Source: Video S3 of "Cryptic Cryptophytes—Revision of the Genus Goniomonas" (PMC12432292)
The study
The authors isolate small, colourless, bacteria-eating flagellates (goniomonads) from marine, brackish and freshwater sites, grow them as single-strain cultures, and compare them by light and electron microscopy and by 18S rDNA sequence.

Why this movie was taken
It appears to be part of the light-microscope record of living cells. The caption gives only the file name, so the strain and species are not known. The image is greyscale, with no fluorescent marker, in a single panel. The methods describe differential interference contrast with a 100x oil objective on cultures in Petri dishes with coverslips; earlier recordings used video-enhanced contrast. Which system was used here is not stated. The paper describes goniomonads as laterally flattened cells with a truncated anterior end, two flagella arising there, and a transverse band of ejectosomes (extrusive organelles) near that end. A contractile vacuole generally lies below the band. No clock or scale bar is visible in the frames supplied; frame interval and playback speed are not given.

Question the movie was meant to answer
What does the living cell look like, and what do the cell, its flagella and its visible contents do over time?

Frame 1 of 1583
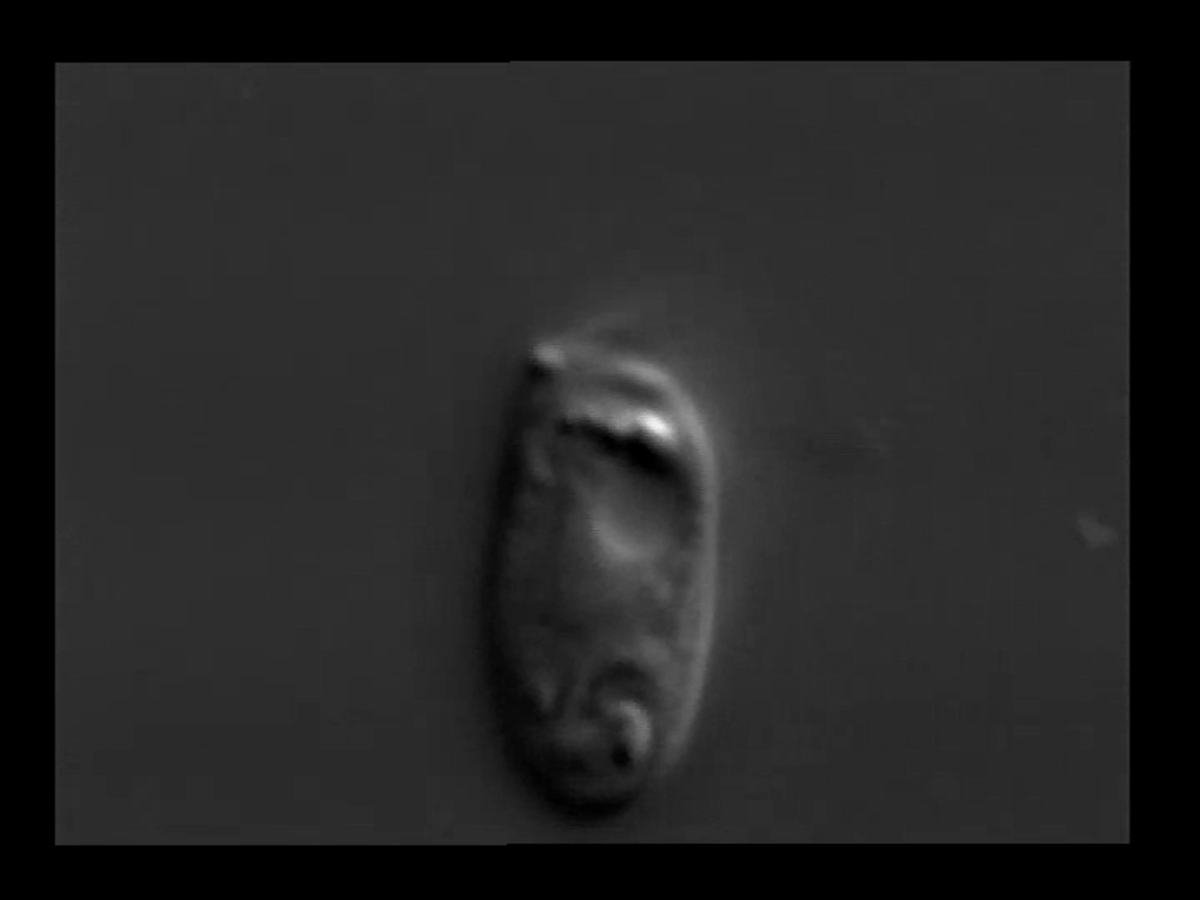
This is a single goniomonad, a colourless flagellate that lives by eating bacteria. It lies on its flattened side, so its internal layout can be read through refractive-index relief without any label. The cell's truncated anterior end slopes away from a small projecting corner, and a faint, thin arc just beyond it is probably part of a flagellum, blurred by beating or out of focus.

The strongest relief comes from the transverse band behind this end, where the ejectosomes sit: tightly coiled, optically dense ribbons that, in cryptophytes generally, discharge explosively when the cell is disturbed. Here the band looks intact, with no sign of discharge.

Just behind it lies a smooth, rounded region whose position fits the contractile vacuole, which collects excess water and expels it. One frame cannot exclude the nucleus or another vacuole; repeated filling and collapse would settle it. Near the rear, a rounded compartment encloses a dense, curved body, probably a food vacuole holding a bacterium or its remains.

The smooth, unbroken outline suggests an intact cell, probably settled near the glass. The recording can now test whether the flagella beat, the vacuole cycles and the posterior contents move or change.

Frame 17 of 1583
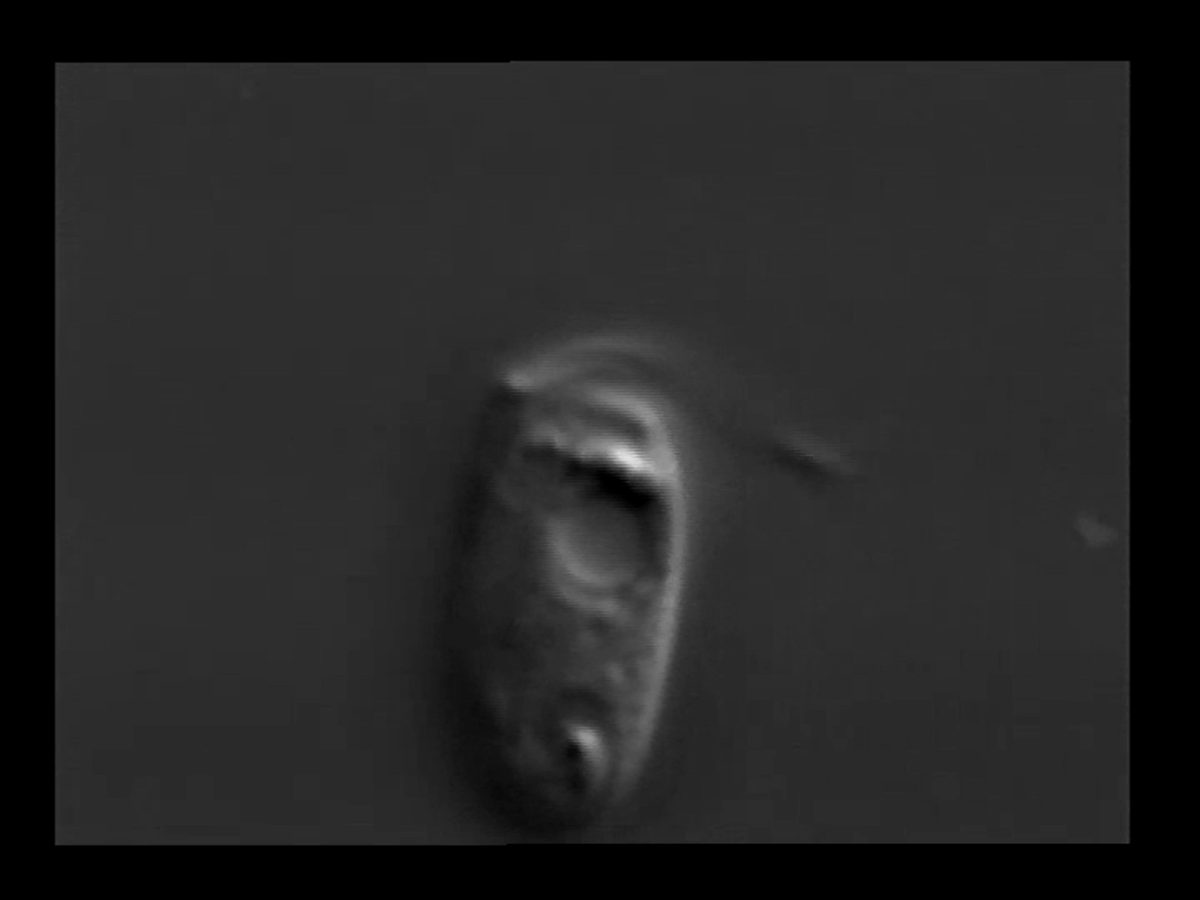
The goniomonad is shifting and tilting under its own flagellar activity or local flow: it slides backward and sideways by less than a tenth of its length. Nothing that surely lies in the sample is in focus beside it, so a stage shift could add to the slide, though not to the tilt. The earlier suggestion that it was settled near the glass now needs softening, since it is not firmly anchored. Its rear swings slightly and one side drops out of focus, consistent with a small roll of the flattened body.

The projecting anterior corner now looks like a flagellar insertion, because a clearer arc springs from it and sweeps over the truncated end. A short streak beyond the cell, changing angle and place, is probably the outer part of the same flagellum, crossing the focal plane, although a bacterium is possible. Dynein-driven bending would explain such changes, but these frames do not resolve a beat.

The ejectosome band remains intact. The presumed contractile vacuole has a rounder, more distinct edge; with the cell tilting, this could reflect focus as easily as filling.

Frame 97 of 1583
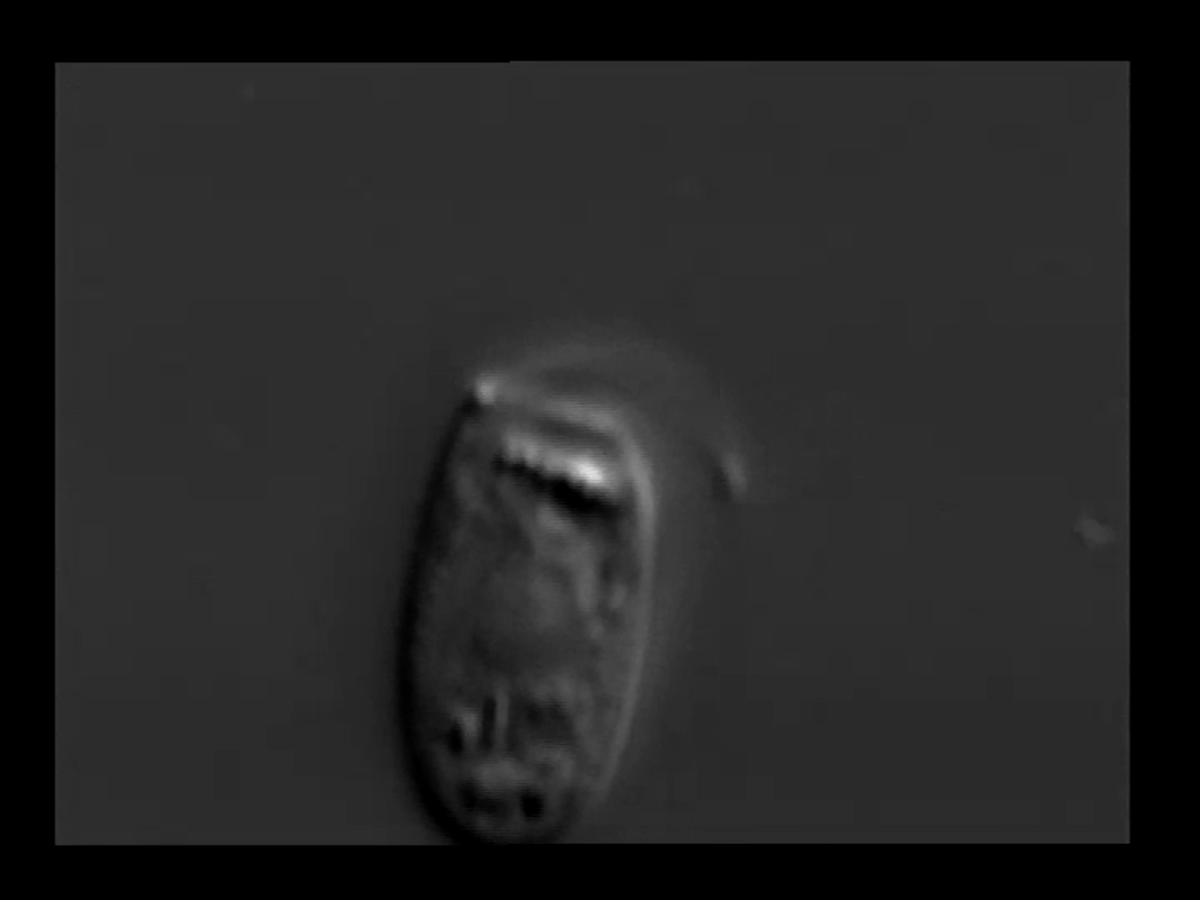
The presumed contractile vacuole is probably emptying. Its smooth, rounded profile shrinks to about half its width while the ejectosome band, nearby cell edge and posterior food vacuole stay in similar focus, so tilt explains the shrinkage poorly. Small vesicle-like profiles crowd around the remnant until it is no larger than they are, perhaps the membrane network that refills it. Only after that does the plane shift within the cell, so the collapse itself is not a focus effect. A refill at the same site would confirm the cycle.

The streak beyond the cell is the outer flagellum, not a bacterium: one continuous filament arches from the anterior corner over the truncated end. Its outer part flicks between neighbouring positions at first, then stays sharp and curls slowly back toward the cell, so its movement is intermittent. A second flagellum is not distinguishable.

As the cell drifts and rolls slightly, the band resolves into a row of separate granules, probably individual undischarged ejectosomes. Rod-like and rounded dense bodies also appear at the rear, possibly ingested bacteria; they came into focus rather than being newly eaten.

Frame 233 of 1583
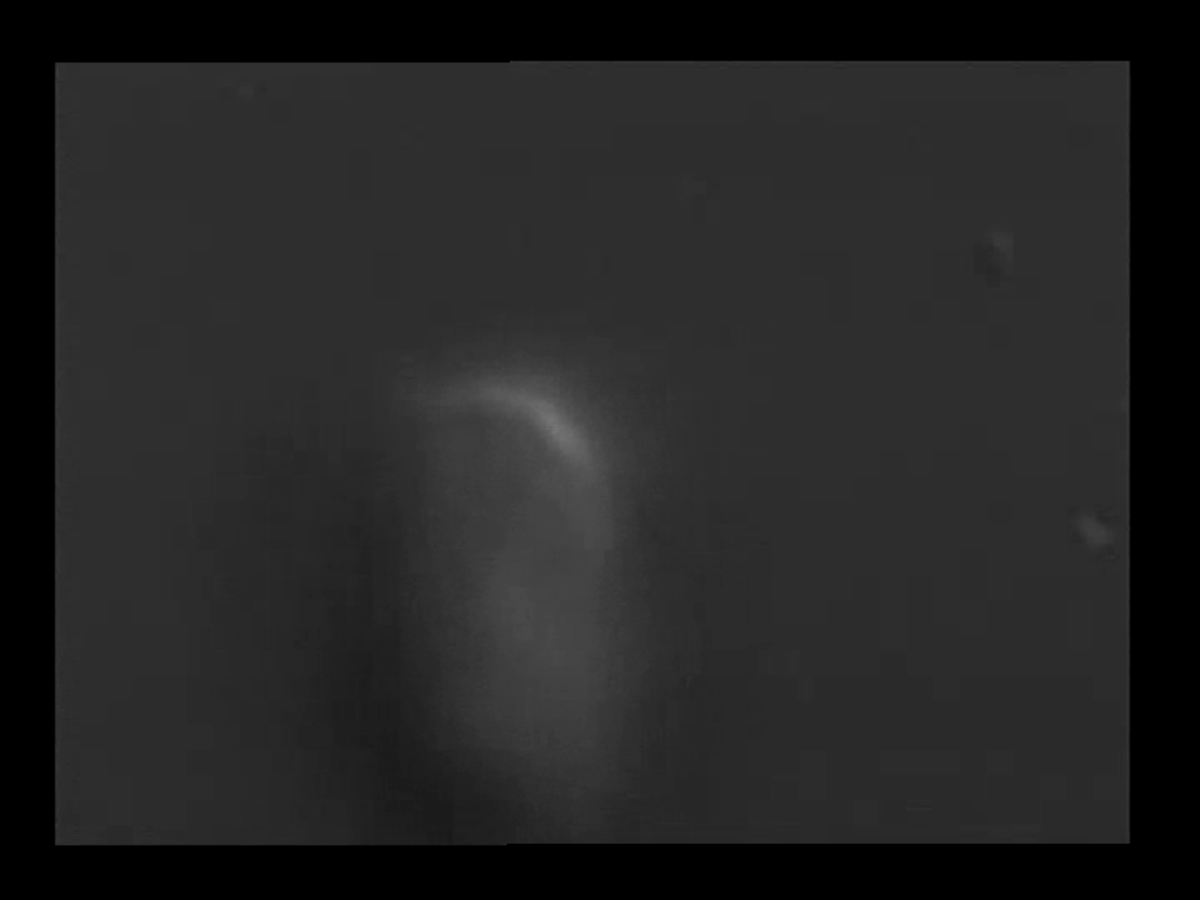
The goniomonad probably carries on unchanged while the focal plane passes through its flattened body and out beyond it. Its contents blur together and a stationary particle nearby comes into view, which fits refocusing better than lysis, though the cell lifting or sinking may contribute.

On the way, the plane grazes the cell surface, where fine dots run in lengthwise rows. These probably mark the periplast, the plated cell covering, or the small ejectosomes known to lie along it in goniomonads. The large anterior band stays undischarged while resolvable.

Two filaments now seem to extend past the truncated end, one arched and one straighter, so both flagella are probably visible, updating the earlier note. They keep similar positions between neighbouring views, but beating cannot be judged at this sampling.

Behind the band, a rounded outline gives way to several small profiles. With depth changing, this does not establish vacuole refilling. The final curved anterior line could be flagellum or cell edge.

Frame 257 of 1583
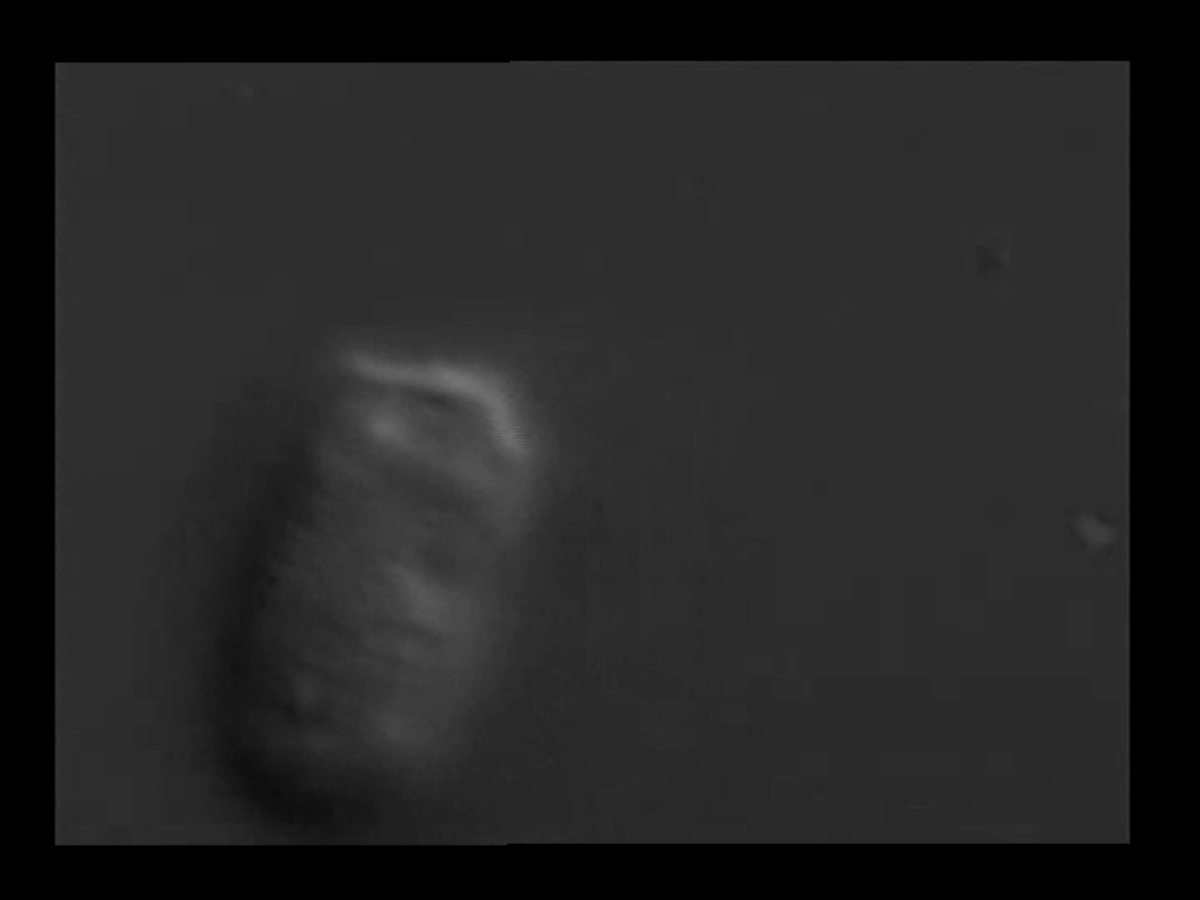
The goniomonad is intact and turning: as its contents return to focus, the body slides sideways and its rear swings farther than its front, so the long axis rotates while nearby particles hold their positions. This supports the earlier reading that the blur was a change of depth, not lysis. Flagellar force probably drives the turn, although local flow could contribute.

The curved anterior line keeps its angular shape and travels with the cell, so it is more likely the rim of the truncated end than a beating flagellum, though a flagellum lying along it cannot be excluded. The ejectosome band reappears behind it as an oblique ridge, with no sign of discharge.

Behind the band, a rounded profile comes into view and then loses definition. It could be the refilled contractile vacuole, but the focal level is still changing, so refilling remains unproven. Fine relief then emerges over the rear, with a slightly scalloped margin, probably surface texture of the periplast or its small ejectosomes.

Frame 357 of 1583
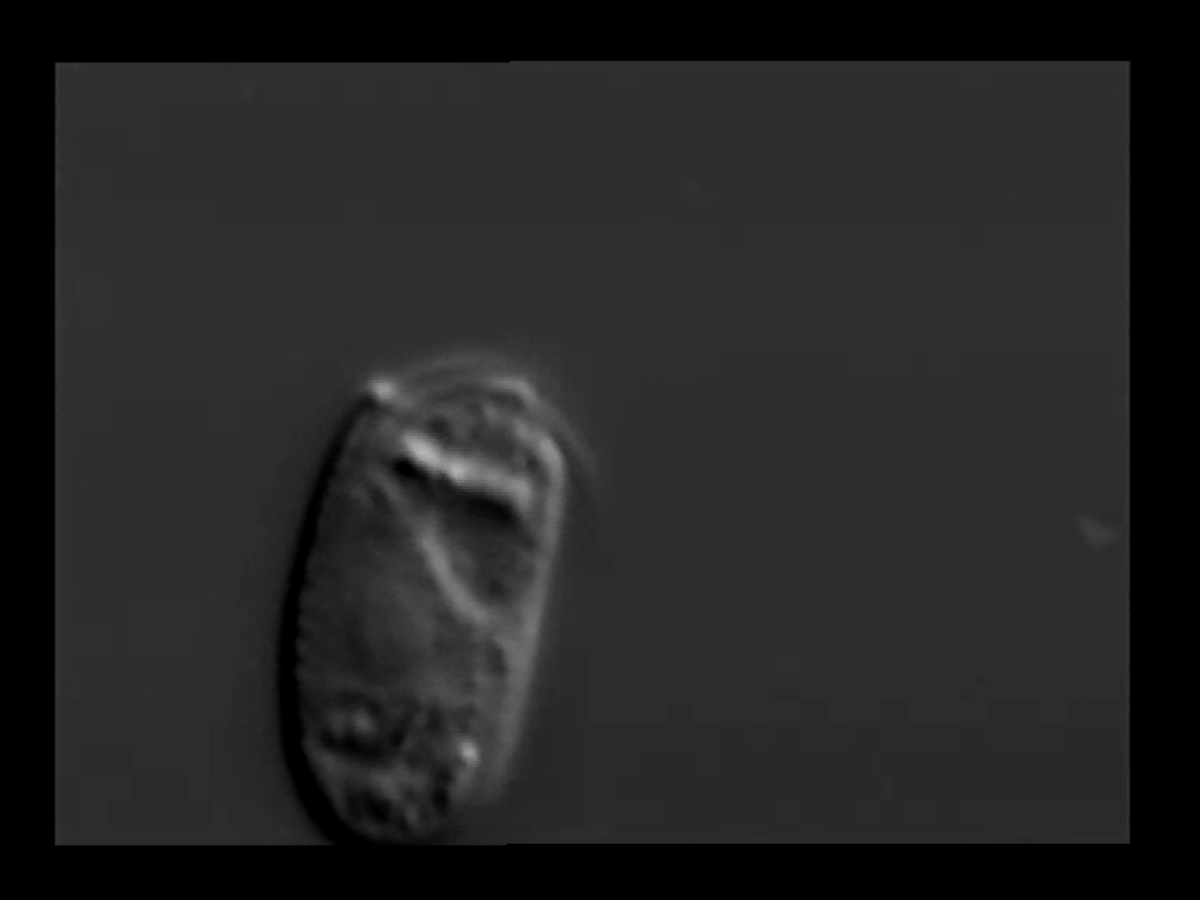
The goniomonad is intact, and as focus passes from its surface into its interior the layers resolve in turn. Dotted rows first cross the cell face, then give way to beading along its margins. That places them at the surface and favours the small ejectosomes beneath the periplast over texture alone. The anterior ejectosome band sharpens into a continuous ridge and remains undischarged.

Behind the band, an oblique boundary now borders a smooth, wedge-shaped compartment. Small profiles inside it fade while the boundary becomes bowed, as it would if vesicles were fusing into a refilling contractile vacuole. The focal change could produce the same sequence, and the boundary might belong to a neighbouring organelle.

Fine arcs now stretch from the projecting corner across the truncated end and past its far side, probably both flagella or one caught in several beat positions. The angular rim stays separate from them, supporting its reading as cell edge. Rounded, granular bodies at the rear are probably food vacuoles, and the cell keeps drifting slowly backward.

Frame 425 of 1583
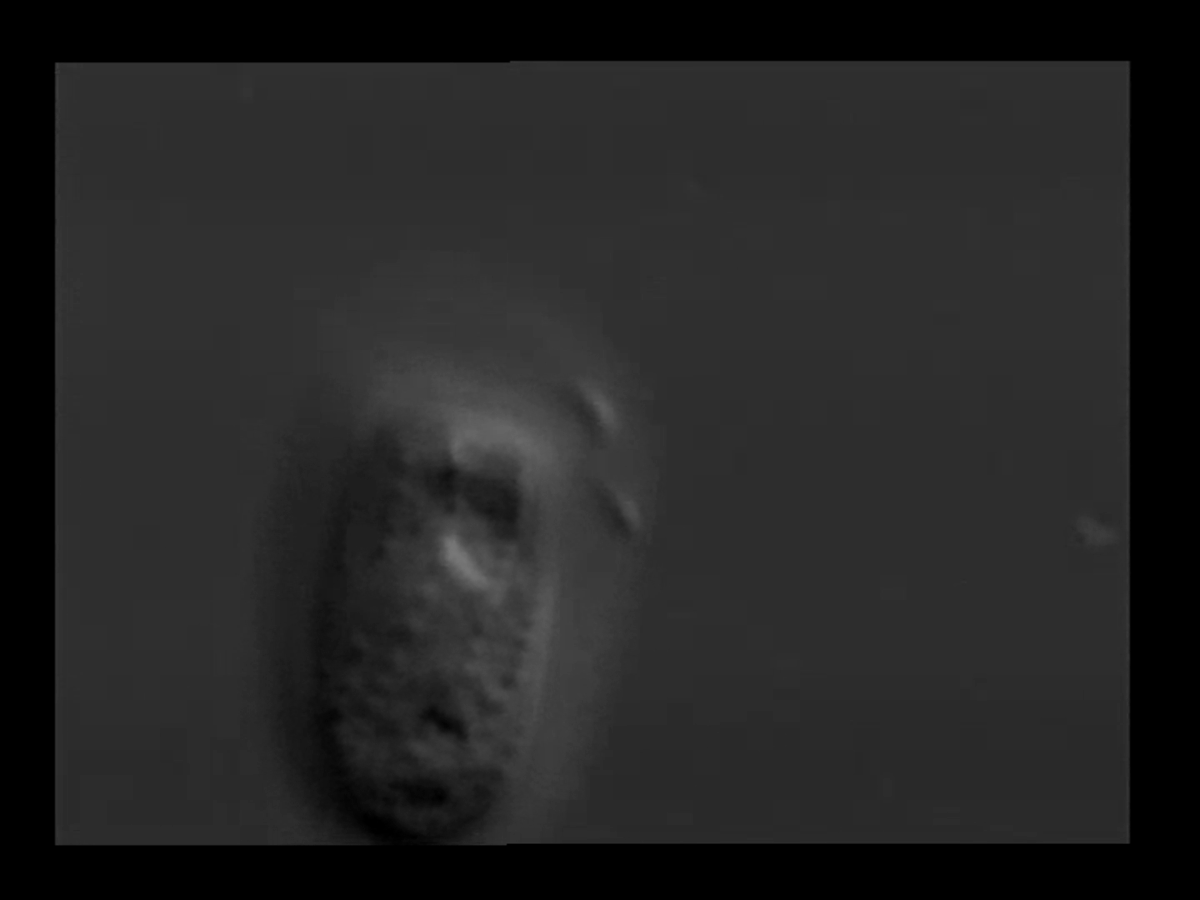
The goniomonad's presumed contractile vacuole rounds up behind the ejectosome band: its oblique boundary becomes a deep curve while the band and posterior food vacuoles stay recognisable. This strengthens the case for refilling, since incoming fluid would stretch the membrane, but the compartment does not clearly enlarge. A gradual focal shift may also contribute, as the band again separates into undischarged granules.

A faint, smooth disc emerges in mid-cell, apart from this compartment. It is probably the nucleus, which makes a nuclear identity for the anterior compartment less likely.

The flagella arch from the projecting corner over the truncated end as two nearly parallel lines, favouring two flagella over one caught in several positions. The plane then moves quickly toward a cell face, leaving two short stretches of flagellum and surface dots in focus. The vacuole's curved edge persists among the dots, so it may lie close to this face. The fading outline reflects depth, not lysis.

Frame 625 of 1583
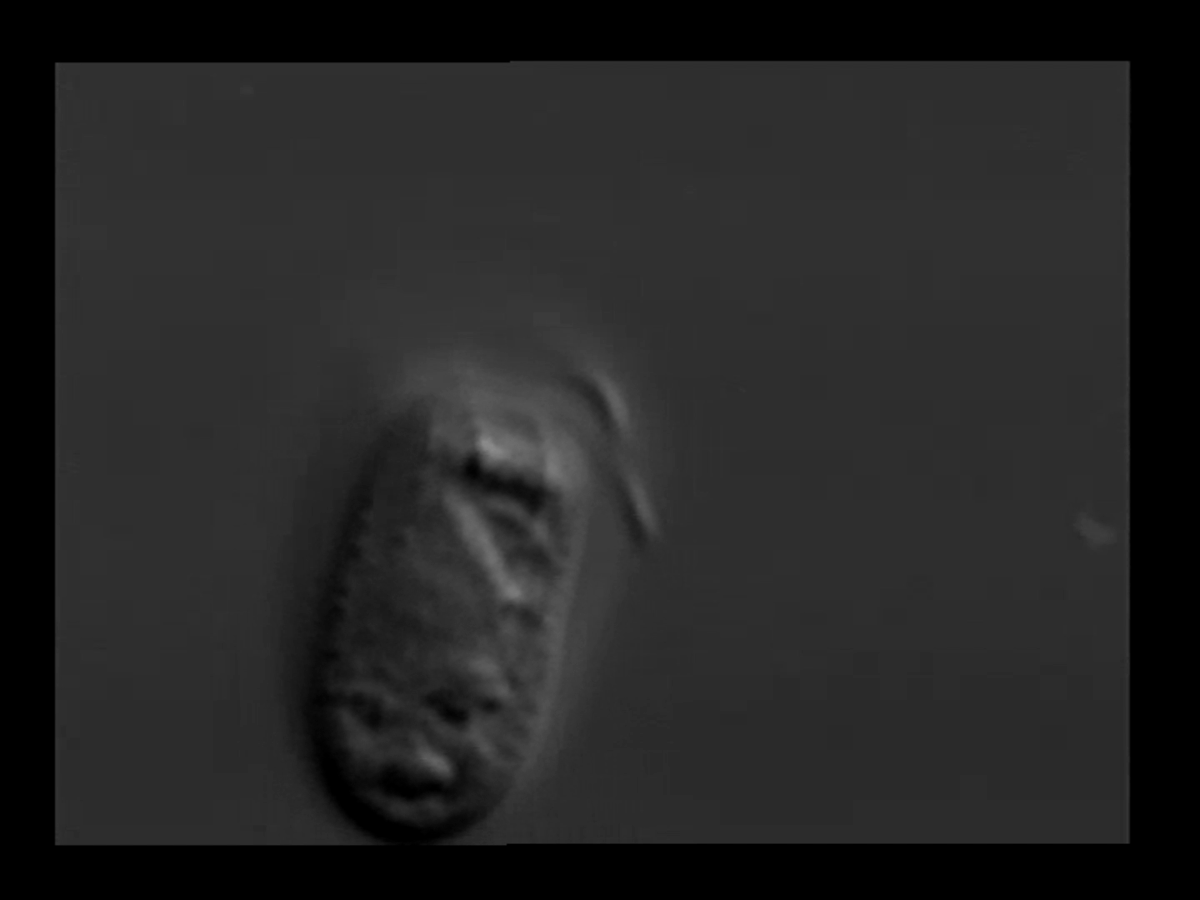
The goniomonad's contractile vacuole has probably expelled its water again. As focus returns from beyond the cell, the vacuole first appears as a rounded disc with a deep curved edge behind the anterior end; within about 25 frames that edge flattens into a straight, oblique boundary, and small profiles appear in the wedge beside it. Focus is then close to that of the previous frame, with the same surface dots and flagellar stretches visible, and there the vacuole was bowed and smooth, so depth alone explains the change poorly. The profiles are probably vesicles or folded membrane that will contribute to refilling, and they persist for the rest of the interval. With the earlier emptying and rounding, this makes a repeating cycle likely, the two collapses lying roughly 490 frames apart.

The ejectosome band returns as an intact ridge, and the posterior food vacuoles remain. The two flagellar stretches now lie almost end to end, reopening the possibility of one flagellum crossing the focal plane here; they hold similar positions between views, so no beat is evident.

